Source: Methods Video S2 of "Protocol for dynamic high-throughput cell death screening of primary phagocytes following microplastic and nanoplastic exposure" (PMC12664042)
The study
The authors describe an assay in which primary human neutrophils or monocytes from healthy donors are exposed to polystyrene or silica particles and imaged automatically in an Incucyte S3 to follow cell death.

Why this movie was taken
It is the monocyte example for 10 µm polystyrene (PS) particles pre-coated with human serum. Monocytes adhered to the plate before particles were added. Four labelled panels: control without particles (top left), PS at 1 µg/mL (top right), 10 µg/mL (bottom left) and 100 µg/mL (bottom right). Grey is phase contrast, showing cells and particles; green is AnnexinV-FITC (phosphatidylserine on dying cells); red is SytoxAADvanced (DNA of cells with permeable membranes); overlap looks yellow. 20× objective, scale bars 200 µm. The printed clock runs from 0 to 5 days, about one frame per hour. The protocol adds the membrane-disrupting detergent Triton X-100 to all wells after at least 72 h; the exact time in this movie is not stated.

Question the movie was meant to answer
How do monocyte appearance and the two death stains change over time, and do they differ with particle dose?

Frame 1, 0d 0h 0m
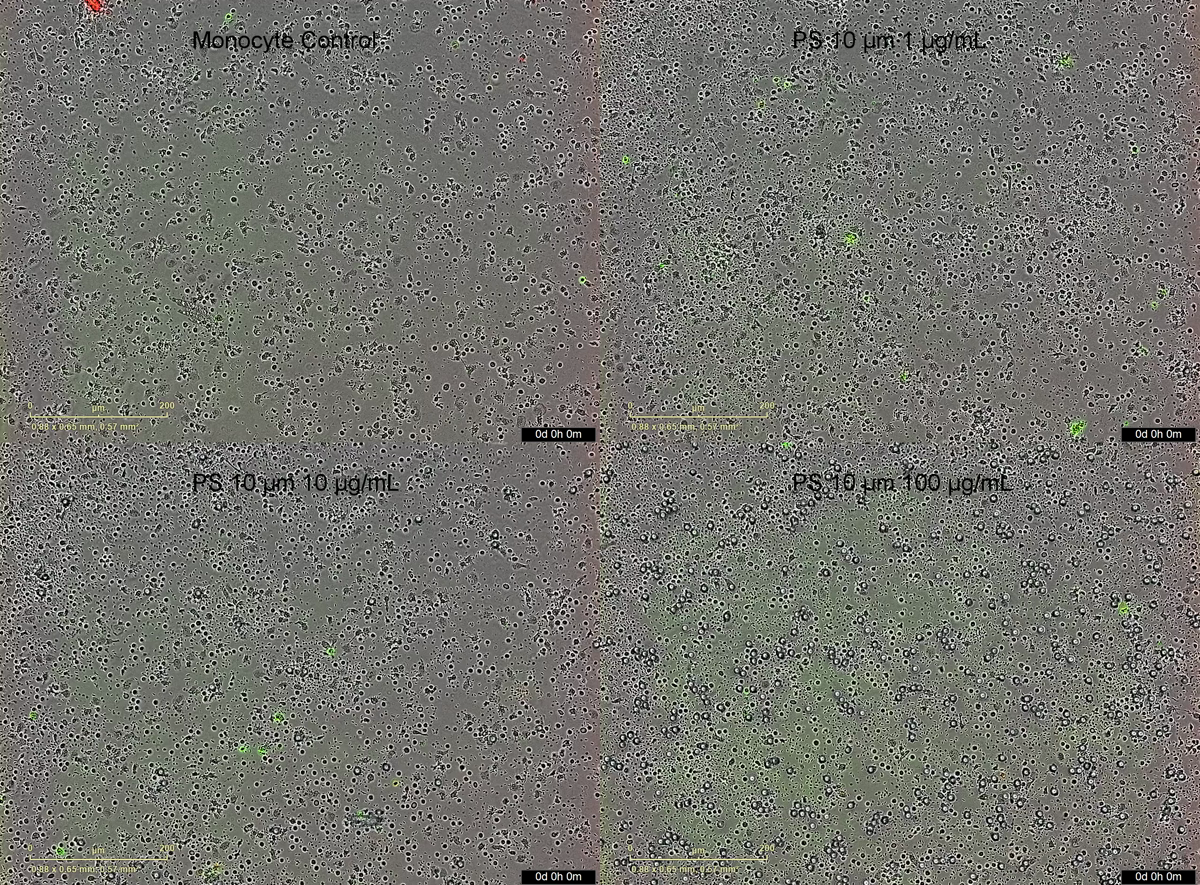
Primary human monocytes, blood phagocytes that have settled on plastic, are meeting spheres about as wide as themselves. Serum proteins on the polystyrene probably include antibody and complement fragments, which Fc and complement receptors can recognise, so a cell may bind a bead, but engulfing one would demand a large share of its membrane and actin; in THP-1 monocytes, 10 µm polystyrene is taken up poorly (PMC13553408). A healthy monocyte keeps phosphatidylserine on the inner leaflet of its plasma membrane. During apoptosis the lipid is exposed and binds AnnexinV, while SytoxAADvanced reaches DNA only once the membrane leaks; a ruptured cell can take both stains. Cultured monocytes also die spontaneously or mature into macrophages depending on survival signals, so the control is essential.

At the start, nearly all cells exclude both stains in every panel. Small round cells lie among irregular, granular, partly spread ones, which are probably the adherent monocytes. The control is sparser, with about 430 round cells against 640-670 at 1 and 10 µg/mL, so the wells are not perfectly matched. Grains only a few µm wide, possibly platelets or cell fragments, also lie between cells. Only scattered cells bind AnnexinV, with no dose order; the large Sytox-positive object at the control's edge is probably debris. Beads are few at 10 µg/mL and abundant at 100 µg/mL, but contact here does not establish uptake.

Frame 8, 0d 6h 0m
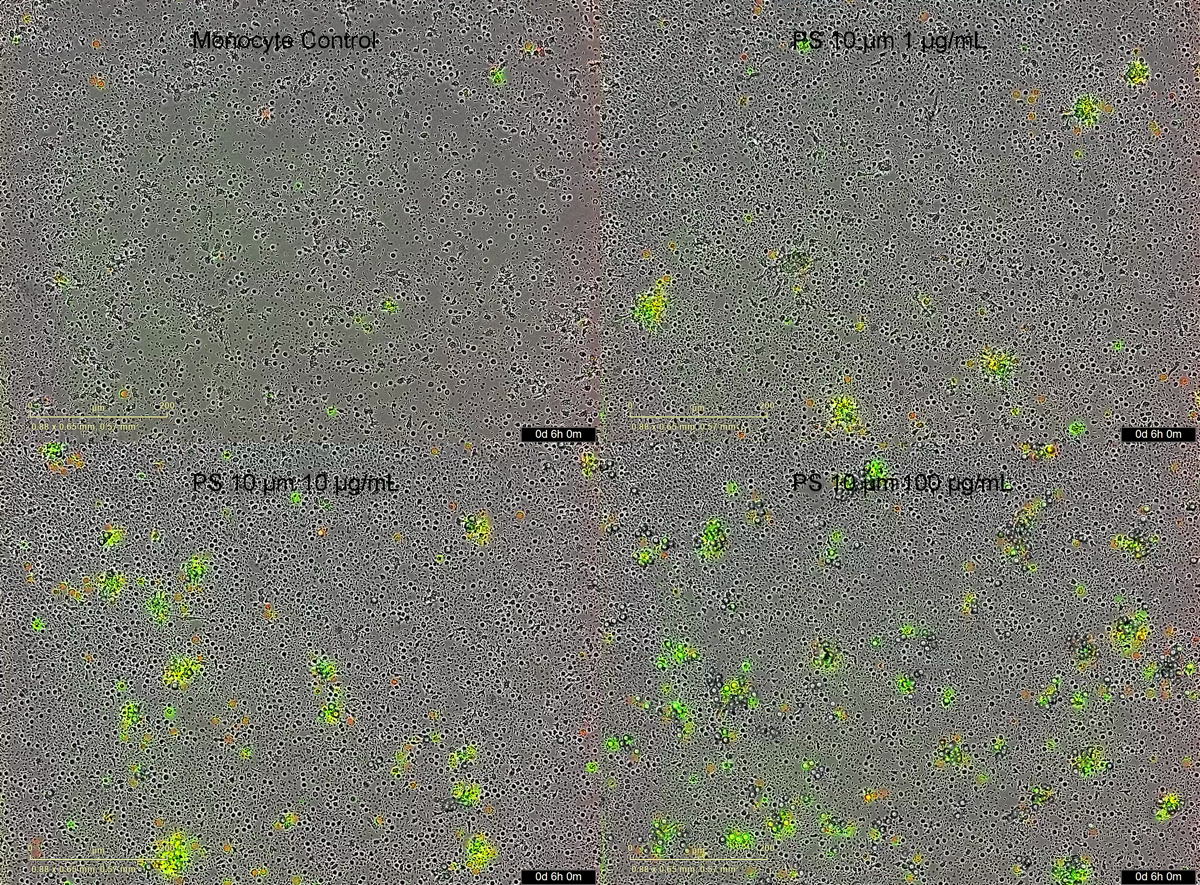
Monocytes and beads are gathering into clumps, and death is concentrated there. At 1 h staining was still sparse, but by 3 h stained clusters had appeared in every bead-treated well, and they grew or brightened afterwards. At 100 µg/mL, beads that had lain scattered are now pulled into compact groups with AnnexinV-positive cells; crawling cells probably haul them together. Cells may be recruited by complement fragments or by signals from bead-bound and dying neighbours, although passive sticking of dead cells and released DNA could also build clumps.

Many clumps carry both AnnexinV and Sytox, so some cells have already lost membrane integrity; the order within single cells cannot be resolved. Clumps number only a few at 1 µg/mL, more at 10 and most at 100, while the control has just isolated stained cells and small groups. This early dose trend argues against ageing alone. Most cells away from clumps remain unstained, suggesting local rather than well-wide toxicity. Uptake is still unproven.

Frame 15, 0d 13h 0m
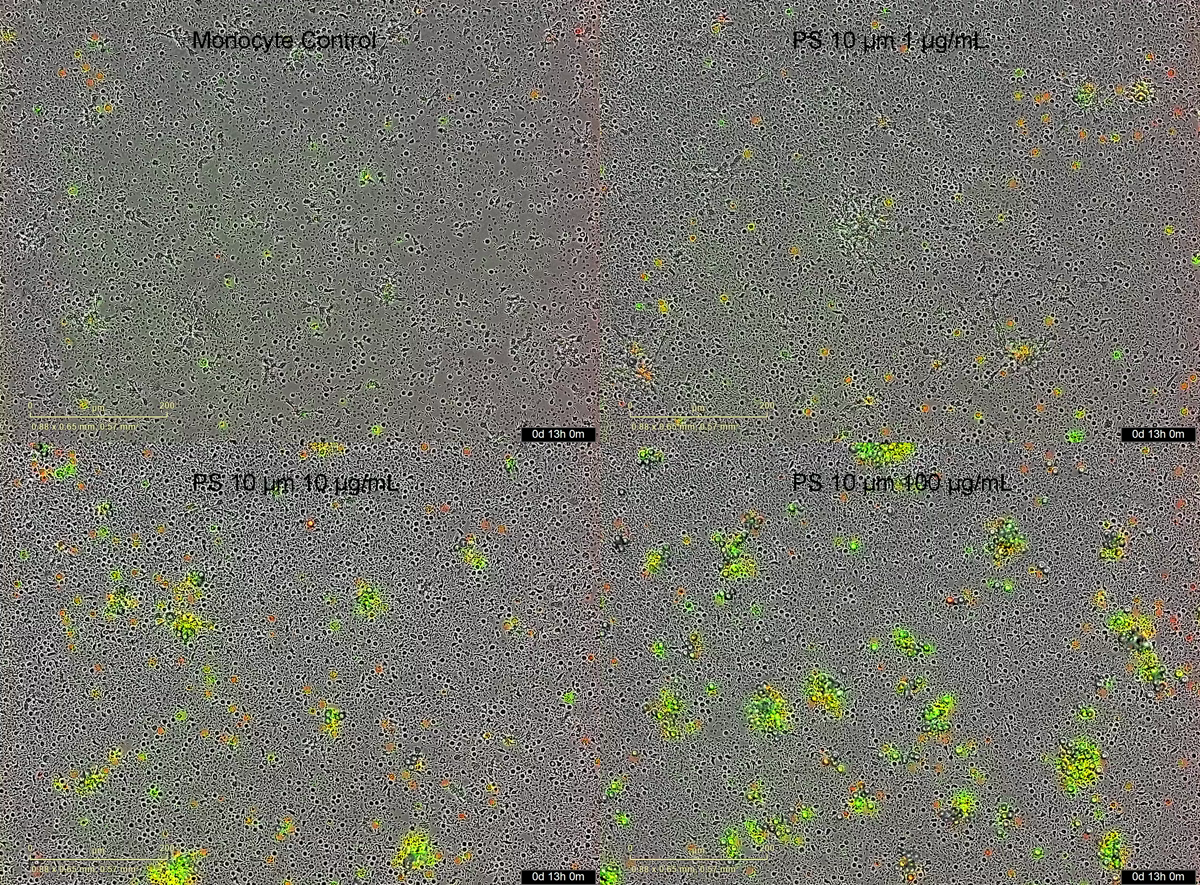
Bead-cell clumps now follow dose-dependent paths. At 100 µg/mL, neighbouring groups converge and merge into larger, compact masses, and the stained clump area grows by about half since 6 h although new groups keep their number near 40; such directed gathering fits living monocytes pulling on shared beads, which probably anchor the clumps. At 1 µg/mL, the stained clumps seen at 6 h loosen from about 8 h and lose over half their area, leaving scattered single cells, many with both AnnexinV and Sytox, and a largely unstained rosette of irregular, outward-pointing, apparently living cells. At 10 µg/mL, some clumps shrink or scatter while a few large ones persist.

This dispersal weakens the idea that released DNA permanently glues clumps together. Fading clumps need not mean recovery: dead cells may be dragged away, detach or be engulfed. Control death remains sparse, though more cells there elongate and form small unstained groups, so some clustering occurs without beads. Most dispersed cells stay unstained at every dose.

Between the cells of every well, including the control, the few-µm grains have thickened into an almost continuous carpet. Settling platelets, shed vesicles or cell debris would each fit.

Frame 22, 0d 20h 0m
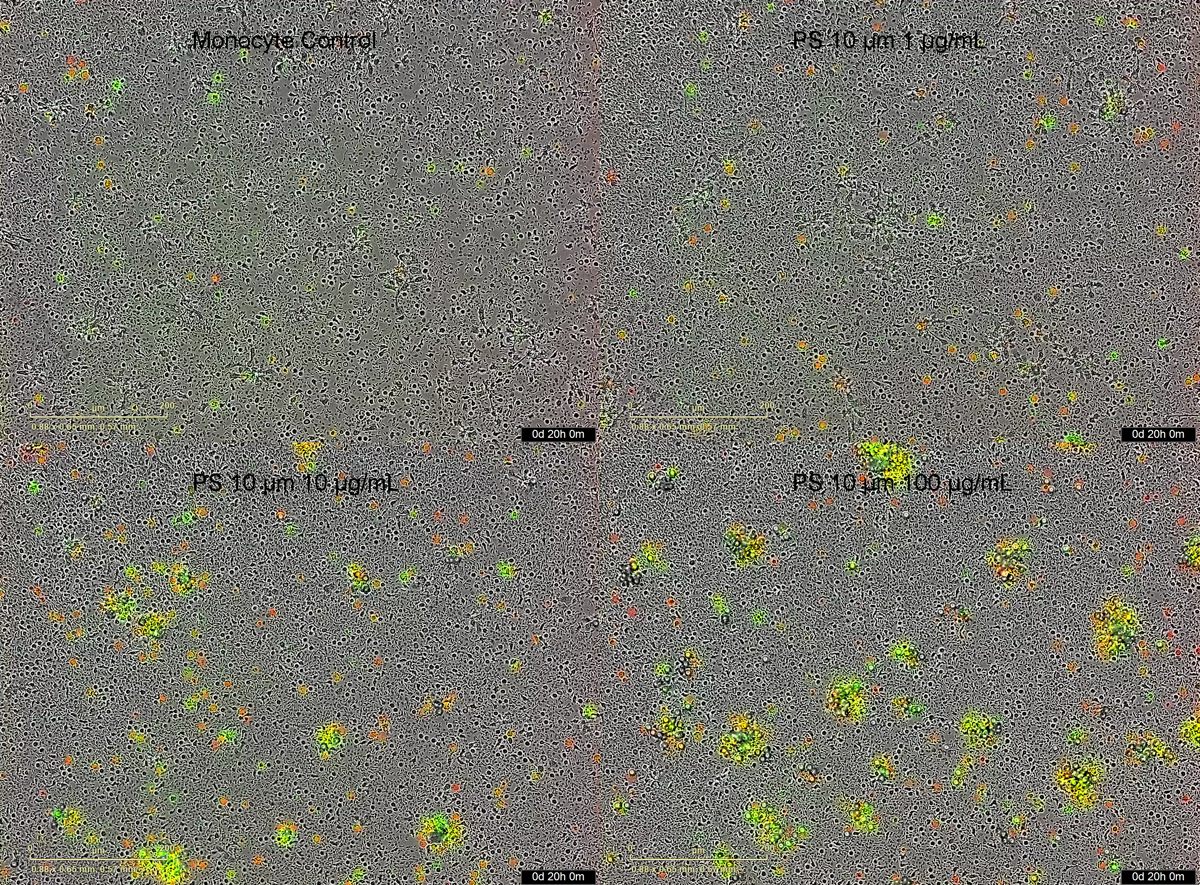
At 100 µg/mL, dying cells inside the bead clumps are losing membrane integrity while the clumps keep being remodelled. AnnexinV dominated many masses at 13 h; by 20 h more of their area carries Sytox as well, which fits apoptotic cells left uncleared and passing into secondary necrosis. Newly recruited cells rupturing directly, or weakening AnnexinV signal, could also shift the balance.

Near one edge of that well, neighbouring groups join, stretch and then round up into one compact mass by about 19 h. Dead cells cannot pull, so unstained living monocytes probably still supply the traction. At 10 µg/mL, a few clumps also tighten while others thin out.

At 1 µg/mL, the unstained cluster spreads into a looser patch and the remaining stained clumps mostly break into single cells, so few beads apparently cannot hold an aggregate together. Control death stays sparse, and most dispersed cells remain unstained at every dose, so toxicity is still local.

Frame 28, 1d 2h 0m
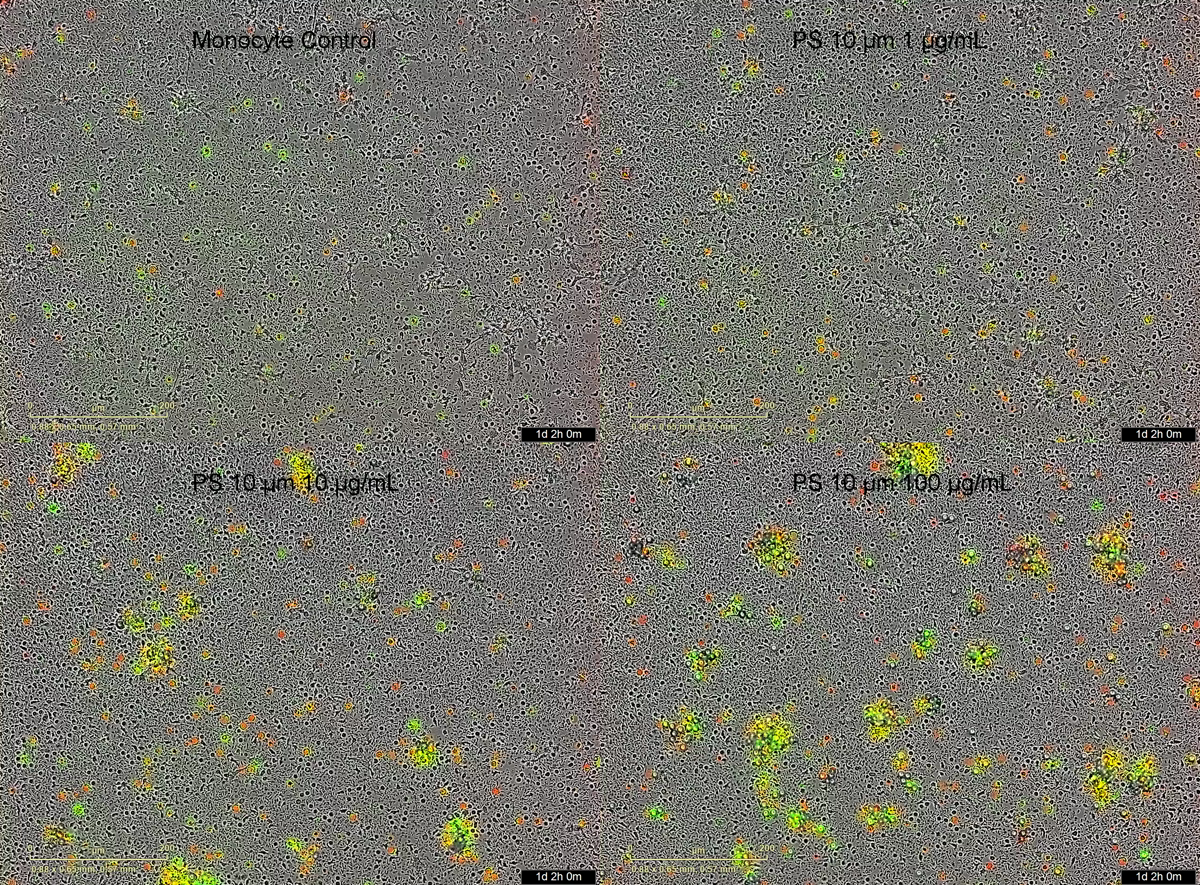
Bead clumps at 100 µg/mL are now moving as whole units, so living monocytes probably still haul these largely dying masses. Between 20 and 26 h, two clumps each travel roughly 110 µm in the same direction while others barely follow; all four wells share a framing shift of only about 30 µm at 25-26 h, so drift cannot explain it. The larger one stretches as it goes and appears to absorb a smaller neighbour around 25 h. Elsewhere two groups come to lie side by side, and one mass trails a chain of smaller clumps, so joining and stretching continue together. At 10 µg/mL, one clump travels a similar distance while a smaller one loosens. Liquid flow could help move loosely attached clumps, but the differing paths favour local pulling.

The shift toward Sytox seen up to 20 h has reached a plateau: less than a fifth of the stained area in these clumps still carries AnnexinV alone, much as at 20 h. Either most gathered cells are already leaky, or newly dying cells replenish the AnnexinV-only pool as fast as older ones rupture. At 1 µg/mL and in the control, stained cells remain mainly scattered.

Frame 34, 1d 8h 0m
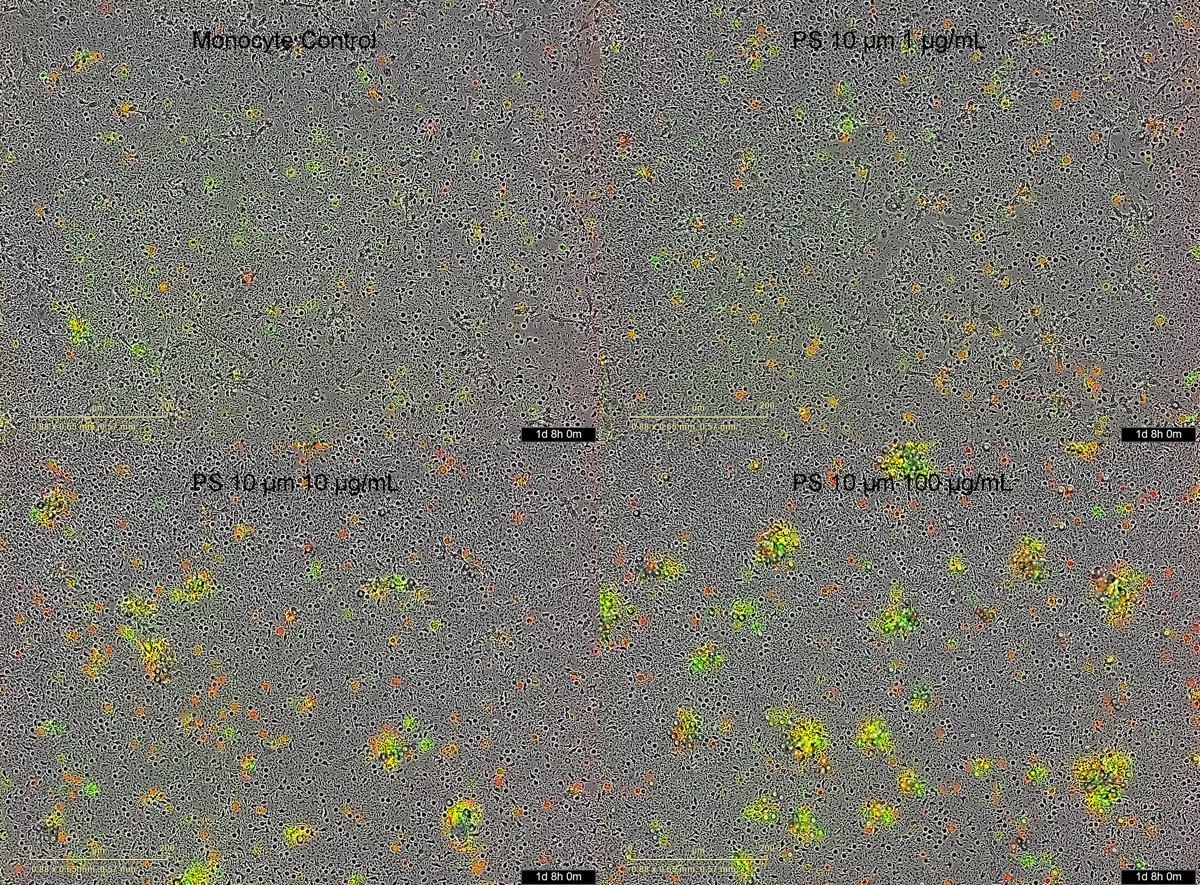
Cells at 100 µg/mL are fusing bead clumps and then drawing them tight. Two mid-field groups join by 27 h, stretch into a chain well over 100 µm long at 28 h, and shorten into a compact mass by 29 h. The chain reaches toward a small bead group that stays behind, as if that attachment failed. Such rapid stretching and recoil fits living monocytes pulling in opposing directions until one contact gives way; actomyosin contraction could then close the mass, although neither cytoskeleton nor adhesion is labelled.

The two masses lying side by side near the edge also become one by about 29 h and then round up. At 10 µg/mL, small groups line up into a chain that persists, so joining need not lead to compaction.

A compact group of AnnexinV- and Sytox-positive cells also gathers in the control, from about 30 h. Dying cells can therefore cluster without added beads, but they do so far less often. Mixed staining and widespread unstained cells otherwise persist.

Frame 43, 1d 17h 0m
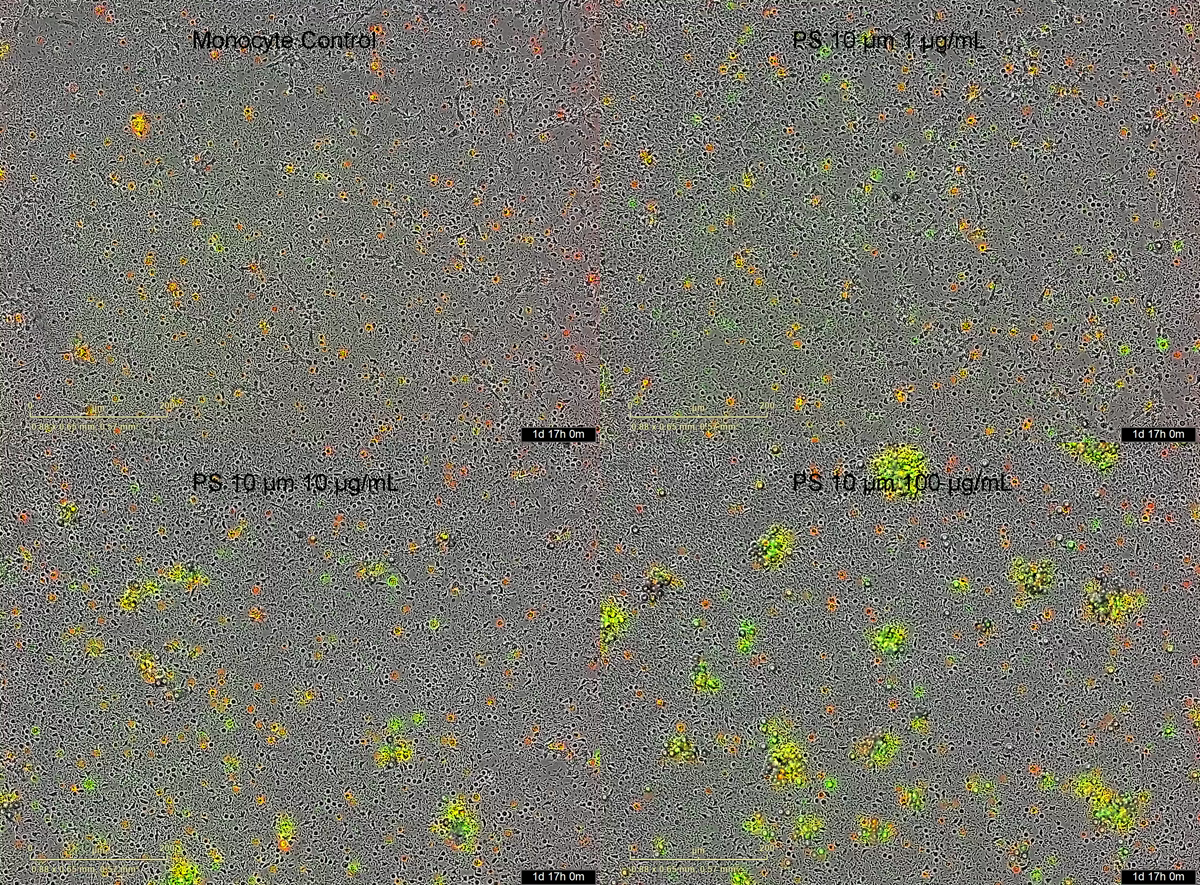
Bead clumps at 100 µg/mL have mostly stopped merging and now change shape nearly in place, perhaps because mobile neighbours have already been gathered or too few pulling cells remain. The mass near the edge of that well stretches from about 35 to 39 h and ends as an oblique, uneven body, while a clump at the upper border enlarges and rounds up. Several clumps become more AnnexinV-rich, which fits newly dying cells joining the pool. In a few others, beads sit bare on one side with stained cells on the other, so cells and beads can separate.

At 10 µg/mL most clumps shrink or thin, some leaving visible beads, while a couple persist.

In the control, single death clusters come and go, one loosening while another tightens from about 37 h, but their number rises from four to about eleven, so bead-free clustering is increasing. Stained control cells also turn Sytox-rich: about a third of their stained area carried AnnexinV alone at 32 h and almost none does now. That is consistent with secondary necrosis, although the falling AnnexinV haze could exaggerate it. Most cells remain unstained at every dose.

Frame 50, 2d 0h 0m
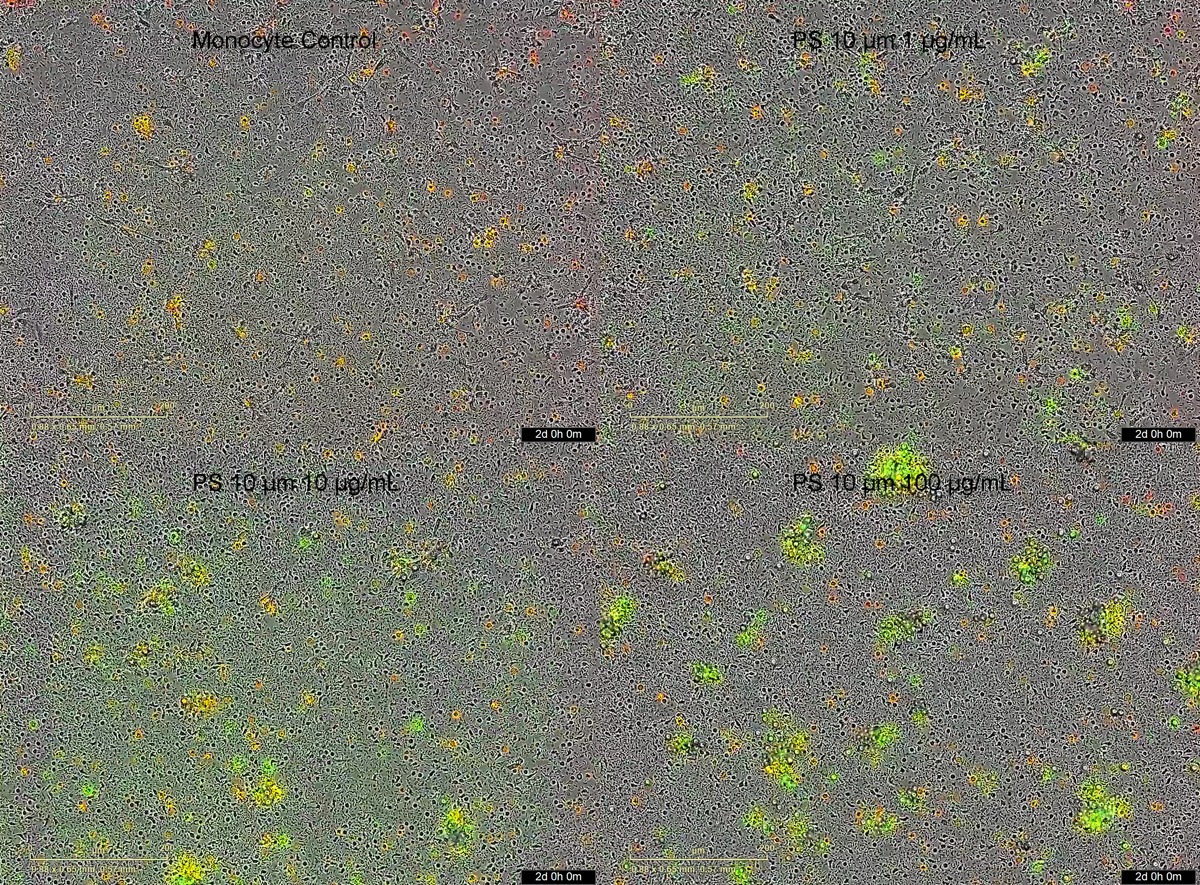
Bead clumps at 10 µg/mL are being pulled apart and redistributed. The mid-well masses divide into smaller groups by about 45 h, and one contracts into a compact double-stained clump. Lower in that well, another mass moves roughly 140 µm between 46 and 47 h while an AnnexinV-rich group beside its starting point stays put, as if an attachment gave way. About 2.4 µm/min would be brisk for cells dragging such a load, so drift of a loosened clump may contribute. Elsewhere, beads gather among irregular, largely unstained cells, so bead contact does not kill promptly.

At 100 µg/mL, the earlier shift toward Sytox is reversing: the AnnexinV-only share of clump stain rises from about a fifth at 41 h to a third. Newly dying cells joining, or old corpses losing stainable DNA, would both fit. The mass near the edge stretches and rounds up again, while central clumps loosen or expose beads. Small stained groups also re-form at 1 µg/mL, so dispersal there was not final.

Control cells include more long, thin forms, possibly maturing toward macrophages, and death stays mostly scattered. The abrupt AnnexinV haze across the 10 µg/mL well at 48 h is probably background, not mass death.

